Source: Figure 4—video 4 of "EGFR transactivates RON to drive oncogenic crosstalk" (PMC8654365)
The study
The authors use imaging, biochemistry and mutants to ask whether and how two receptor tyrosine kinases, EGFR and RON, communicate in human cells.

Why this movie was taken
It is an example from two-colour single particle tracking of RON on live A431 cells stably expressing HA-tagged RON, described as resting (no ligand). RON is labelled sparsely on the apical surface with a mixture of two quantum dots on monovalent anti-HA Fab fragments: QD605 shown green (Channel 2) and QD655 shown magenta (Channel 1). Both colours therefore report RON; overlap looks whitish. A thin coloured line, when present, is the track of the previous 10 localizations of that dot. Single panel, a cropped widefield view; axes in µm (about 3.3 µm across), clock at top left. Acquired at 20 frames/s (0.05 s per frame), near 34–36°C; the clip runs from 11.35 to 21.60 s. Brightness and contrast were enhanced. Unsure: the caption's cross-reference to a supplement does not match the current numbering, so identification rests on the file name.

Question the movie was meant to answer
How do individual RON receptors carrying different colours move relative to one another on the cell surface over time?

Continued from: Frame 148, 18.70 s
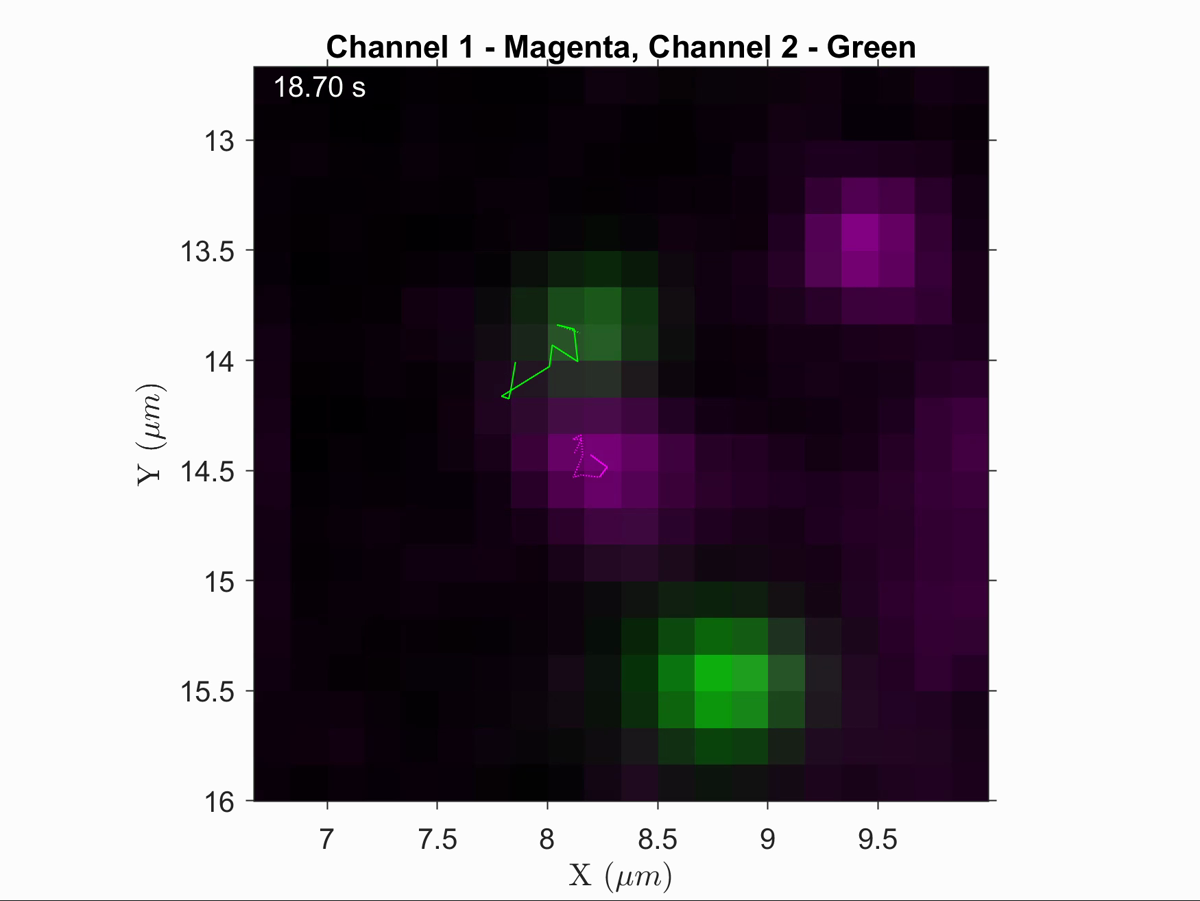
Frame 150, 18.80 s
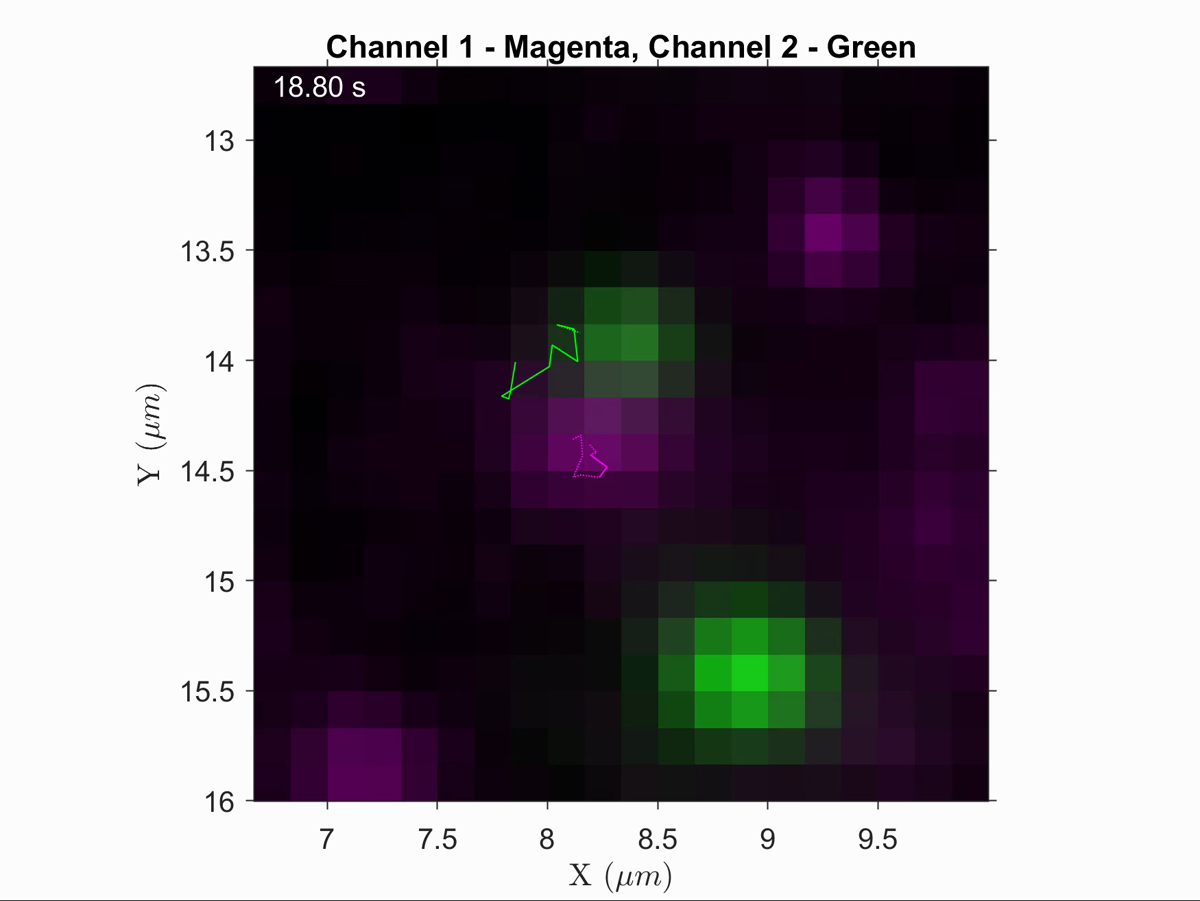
The two central RONs remain neighbours without pairing. The QD655-RON edges about 0.1 µm toward the QD605-RON by 18.75 s, still inside the small area it has occupied, which fits the earlier picture of a receptor rattling within a corral or tethered loosely to cortical actin or an unlabelled partner. The QD605-RON's signal shifts about 0.15 µm sideways only afterwards, by 18.80 s, but its track gains no points, so that step is visible yet not measured. The moves differ in timing and direction, and the centres stay about 0.5 µm apart, so the overlapping margins mean neither contact nor coupling.

An outlying QD655-RON is more mobile, moving about 0.2 µm inward over two frames while its dot dims. The edge QD605-RON shifts only about 0.1 µm. A QD655 signal also appears by 18.75 s, within about 0.2 µm of where the outlying dot vanished at 18.60 s. It is probably the same receptor after a blink, though a new arrival from outside the cropped area cannot be excluded.

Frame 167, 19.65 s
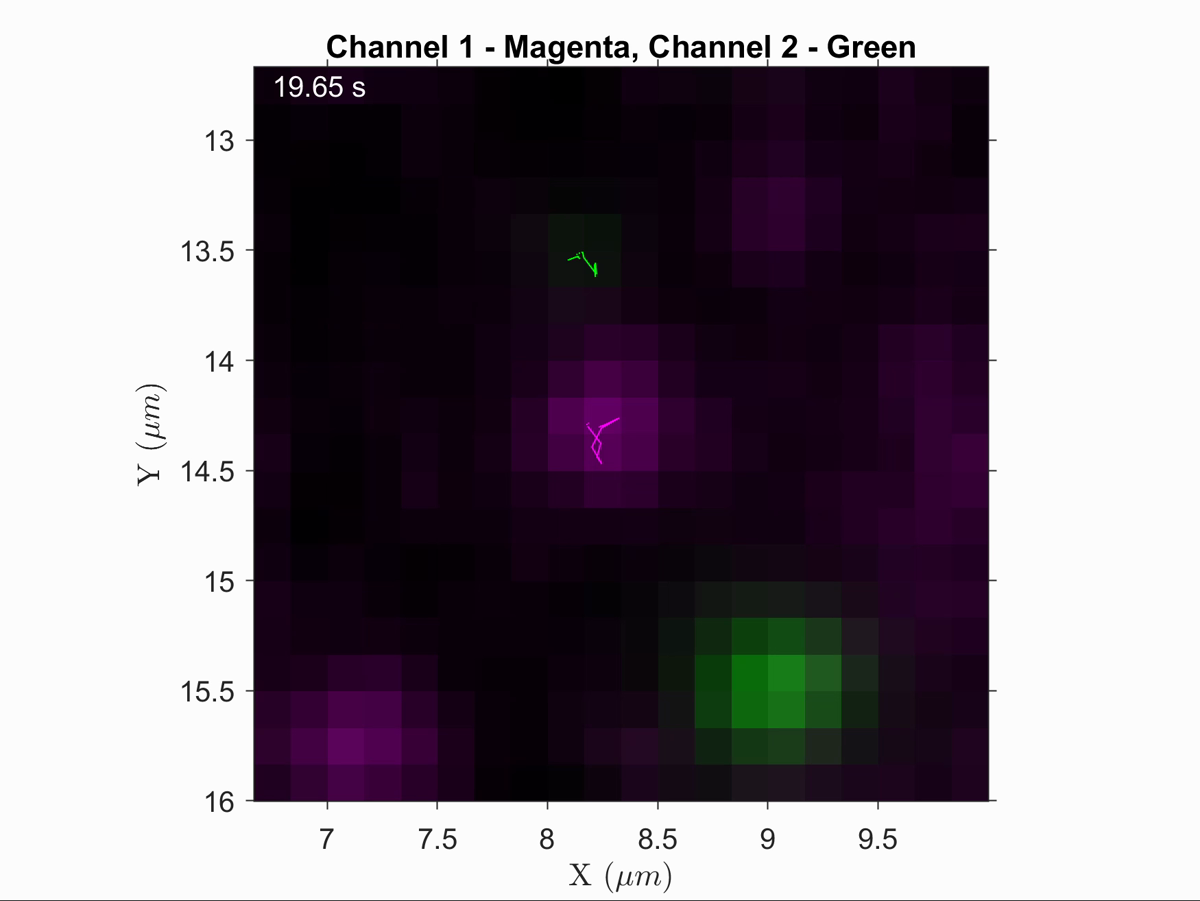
The QD605-RON makes another short hop away from the still-confined QD655-RON, then pauses. It moves about 0.25 µm between 18.95 and 19.15 s and stays almost in place to 19.25 s while its dot is bright. The QD655-RON does not follow: its signal remains within about 0.1-0.2 µm of the same site, although its track gains few points. Their separation grows from about 0.45 to 0.85 µm, partly because the QD655-RON edges the opposite way, which argues further against a lasting dimer. Hopping between actin or membrane compartments would produce this step-and-pause motion, but so could diffusion sampled briefly.

The QD605 dot dims at 19.35 s, is dark by 19.50 s and faintly back by 19.60 s within about 0.1 µm, so blinking is likely and the receptor probably stayed there. Two outlying QD655 dots also fade and return nearby, again fitting blinking and not arrival or loss of receptors. The edge QD605-RON backtracks, ending about 0.2 µm toward the patch edge, still moving independently.

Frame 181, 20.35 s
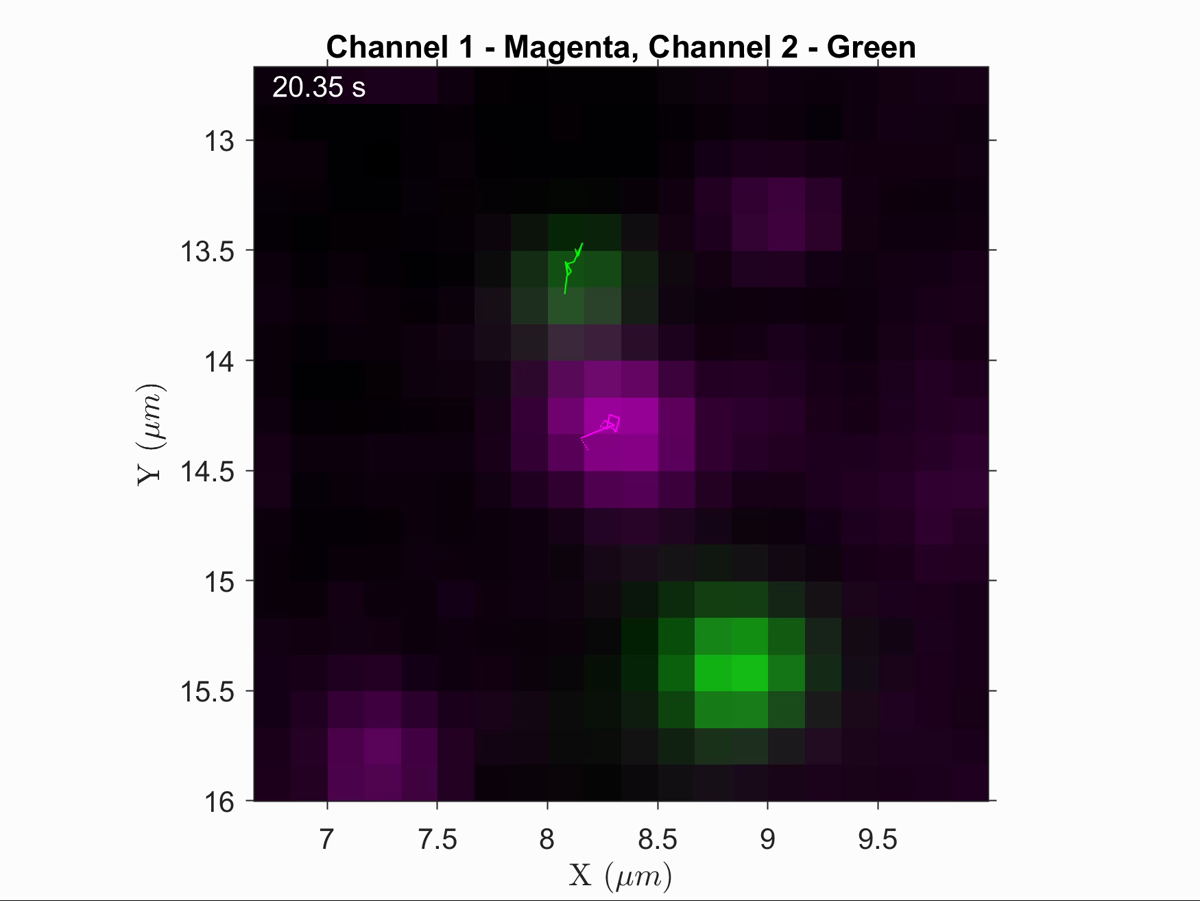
The QD605-RON ends a long local pause and starts back toward the QD655-RON, which stays confined. Its dot is nearly dark at 19.75 s and bright again by 20.10 s within about 0.1 µm of where it faded. This supports blinking and suggests that the receptor stayed near that site for about 1 s, with no labelled receptor beside it. A hold by cortical actin or an unlabelled partner is plausible, so pausing alone is poor evidence that two labelled RONs have bound.

After another brief blink near 20.20 s, the QD605-RON shifts about 0.15 µm by 20.35 s, narrowing the separation from about 0.75 to 0.65 µm. The QD655-RON only jitters within roughly 0.15 µm, even with its dot bright, so the approach is one-sided. The overlapping margins are not contact; repeated return may reflect neighbouring compartments or slow diffusion.

The edge QD605-RON drifts about 0.2 µm inward by 20.00 s, then lingers, on its own schedule.

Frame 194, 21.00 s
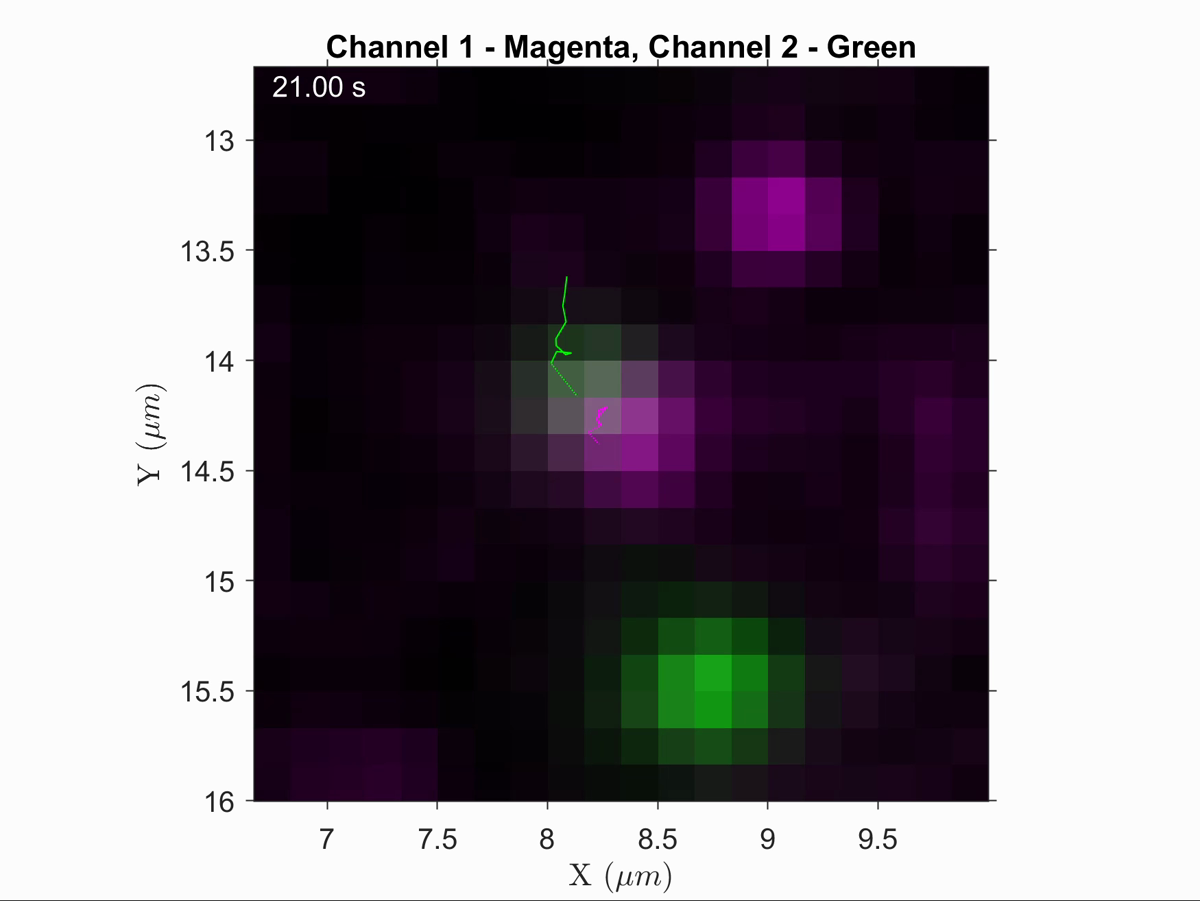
The QD605-RON returns almost to the QD655-RON, bringing the two receptors into their closest approach since they parted near 17.1 s. It covers about 0.2-0.25 µm by 20.55 s, slows within roughly 0.1 µm, then advances another 0.15-0.2 µm by 21.00 s. The QD655-RON stays within about 0.15 µm throughout, so this is again a one-sided approach to a held receptor. The separation falls from about 0.65 to 0.2-0.25 µm.

Their signals overlap strongly from 20.90 s but remain visibly offset at 21.00 s, so contact is not shown. The QD605-RON's track gains no points from 20.85 to 20.95 s, leaving part of its final approach poorly measured. Its slowing also came before close overlap, so a partner need not have caused it.

Repeated encounters between neighbours in actin or membrane compartments could promote ligand-independent pairing, as simulations find for co-confined ErbB receptors [PMC4981600], but chance return by slow diffusion remains possible. The edge QD605-RON shifts about 0.15-0.2 µm, mostly after 20.80 s, still unpaired.

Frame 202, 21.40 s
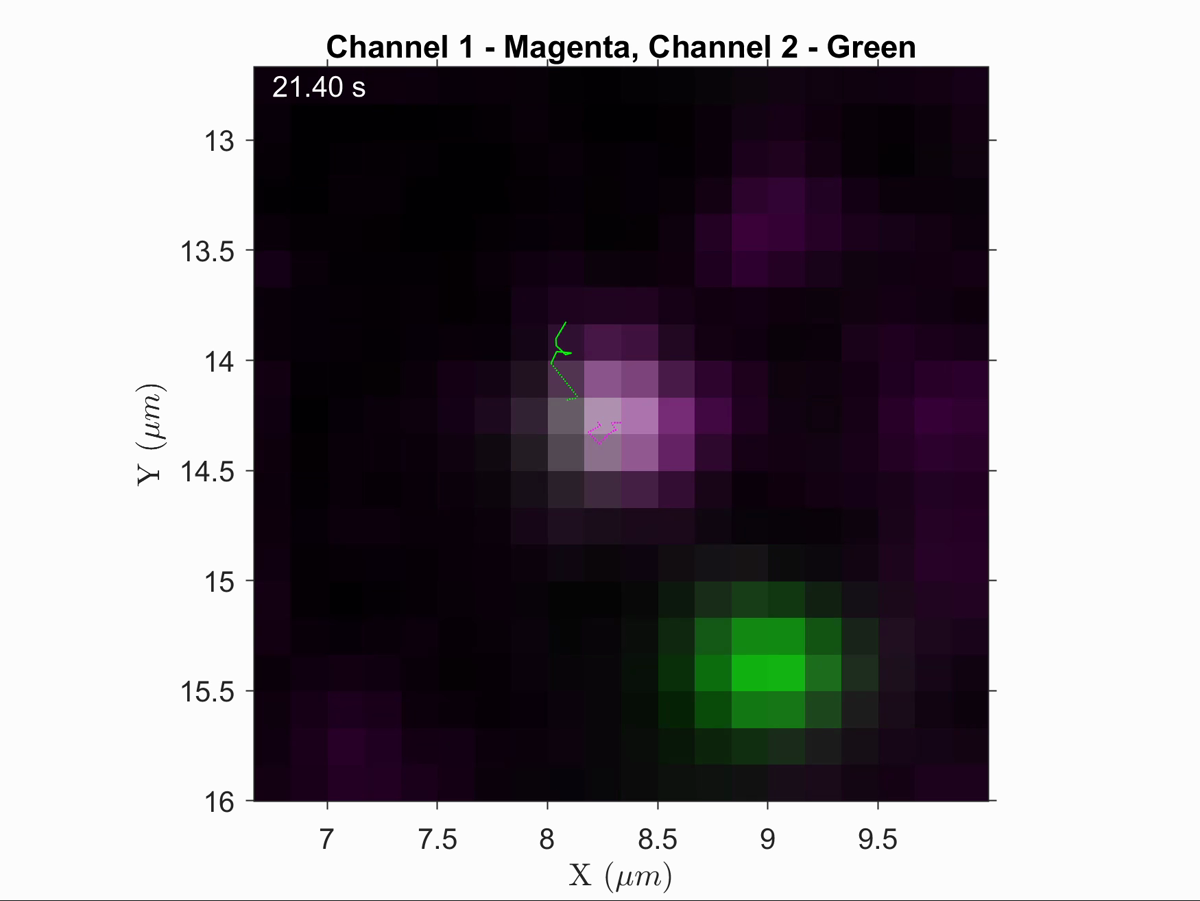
The two central RONs stay beside each other without locking together, then draw into their closest overlap since returning. The QD605-RON first hovers, and at 21.20-21.25 s its signal is still clearly offset from the QD655-RON by roughly 0.3 µm. Between 21.25 and 21.35 s it shifts about 0.1-0.2 µm toward its neighbour, and by 21.40 s the spots largely merge. The QD655-RON remains within about 0.15 µm, so the approach is again one-sided.

The QD605-RON's track gains no points after about 21.15 s, so this last step is seen but not measured, and contact is not shown. Bleed-through is unlikely, since the bright outlying QD655 dot gives no QD605 signal. Renewed ligand-independent pairing is possible, but re-entry into a shared actin or membrane corral, or chance, fits as well.

Meanwhile the edge QD605-RON, nearly still until 21.25 s, hops about 0.25-0.3 µm by 21.35 s, a short pause-and-step without a partner. The outlying QD655 dot dims in place, probably blinking.

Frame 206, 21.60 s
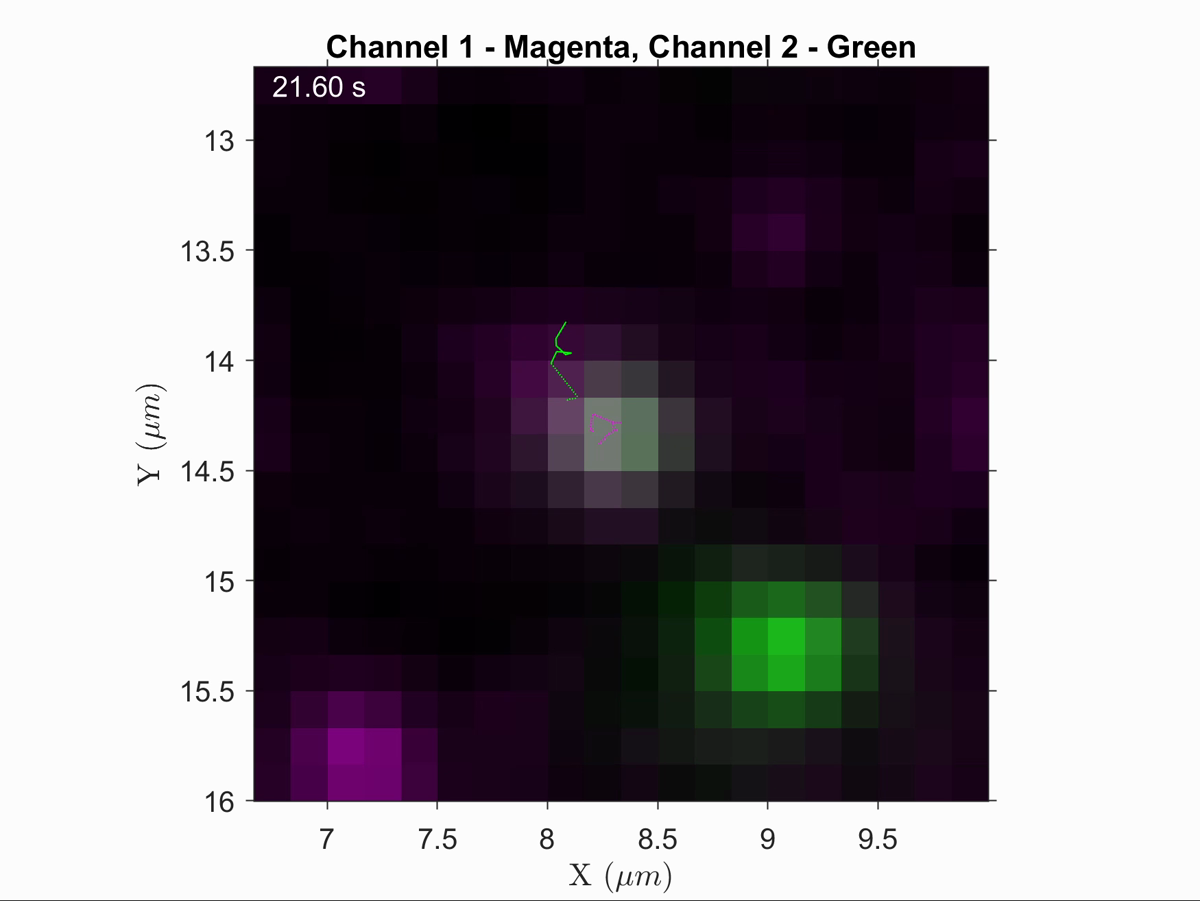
The two central RONs share one small area of membrane as the clip ends, with their centres staying within about 0.1 µm of each other from 21.40 to 21.60 s. This is as close as in their earlier marked encounter. The QD605 signal passes from one flank of the QD655 signal to the other, a relative change of about 0.15 µm, but each receptor contributes only about 0.05-0.1 µm, and much of it is the fading QD655 signal spreading the opposite way. Shifts this small are near the frame-to-frame jitter of these dots, so they neither show opposed motion nor rule out a complex.

Brief ligand-independent contact and two receptors sharing an actin or membrane corral therefore remain equally open. Neither receptor travels in these 0.2 s, so joint motion is untested. No new interaction marking appears, but the QD605 track gains no points, so its absence says little.

Two outlying QD655 dots brighten and fade near fixed sites, again probably blinking, and the edge QD605-RON shifts only about 0.1 µm. Across the clip, these resting receptors meet repeatedly and linger together once for about 1.4 s, without sustained joint travel.

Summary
RON diffuses in the plasma membrane and can be slowed by cortical actin, membrane domains or binding partners; in receptors of this family, pairing lets kinases phosphorylate each other. Here a few resting receptors, each followed by a quantum dot, alternate between short runs and pauses. Two central RONs become neighbours at 11.75 s, then move independently (13.30-15.30 s). The QD605-RON travels about 0.45 µm to the QD655-RON's site by 15.60 s and stops. The analysis marks a probable interaction, and the centres stay within about 0.1-0.2 µm until about 17.00 s, although the QD655 dot is dark for part of that time. At 17.20 s they are about 0.5 µm apart with both dots bright. The QD655-RON stays held within a few tenths of a micrometre, while its neighbour wanders up to about 0.85 µm away (19.25 s) and returns by 21.00-21.60 s, ending within 0.1 µm. Transient ligand-independent binding or a shared corral would each explain these encounters. The edge QD605-RON moves on its own schedule throughout.

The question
Partly answered. The movie clearly shows that differently labelled RONs usually move independently but repeatedly come close, linger and separate without added ligand. Independence is clearest at 13.55 s and 19.10 s, when one moves and the other does not. The main encounter runs from about 15.60 to 17.00 s, with both dots visible at 16.50 s and separation evident at 17.20 s; they lie equally close at 21.40-21.60 s. Beside its neighbour the QD605-RON takes steps of about 0.04 µm per frame, against about 0.08-0.09 µm while wandering, as binding would predict. RON can dimerize without ligand at high density [PMC3405059], and about 1.4 s is similar to the roughly 1 s life of ligand-driven MET dimers [PMC12824565]. None of this establishes binding, because the pair barely travelled together and their small steps were not correlated, blinking hid part of the encounter, and the optics cannot resolve contact. One pair also cannot give a dimer lifetime or frequency.

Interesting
1. The QD655-RON stays within about 0.35 µm from 15.5 to 21.6 s, whether or not its labelled neighbour is present. Actin, a membrane domain or unlabelled RON or EGFR could hold it. The confinement is fairly certain, its cause unknown. Test with mild actin disruption, EGFR knockout or EGFR labelled in a third colour.

2. The QD605-RON leaves and returns to the same site (15.60 and about 21.00 s). Adjoining compartments could favour repeated binding and so ligand-independent signalling; in simulations of ErbB receptors, shared confinement raises pairing [PMC4981600]. Confidence is low, since slow diffusion also returns. Compare return times across many pairs with simulated independent diffusion, and with a dimerization-deficient RON.

3. The QD605-RON pauses for about 1 s with no labelled receptor beside it (about 19.15-20.30 s, partly while dark), just as tightly as it did beside the QD655-RON, and even more tightly at 14.15-14.55 s. Slowing therefore need not mean pairing with another labelled RON, although sparse labelling hides most receptors. Confidence is moderate. Test with denser labelling using non-blinking dyes, and by measuring whether pairs move together.

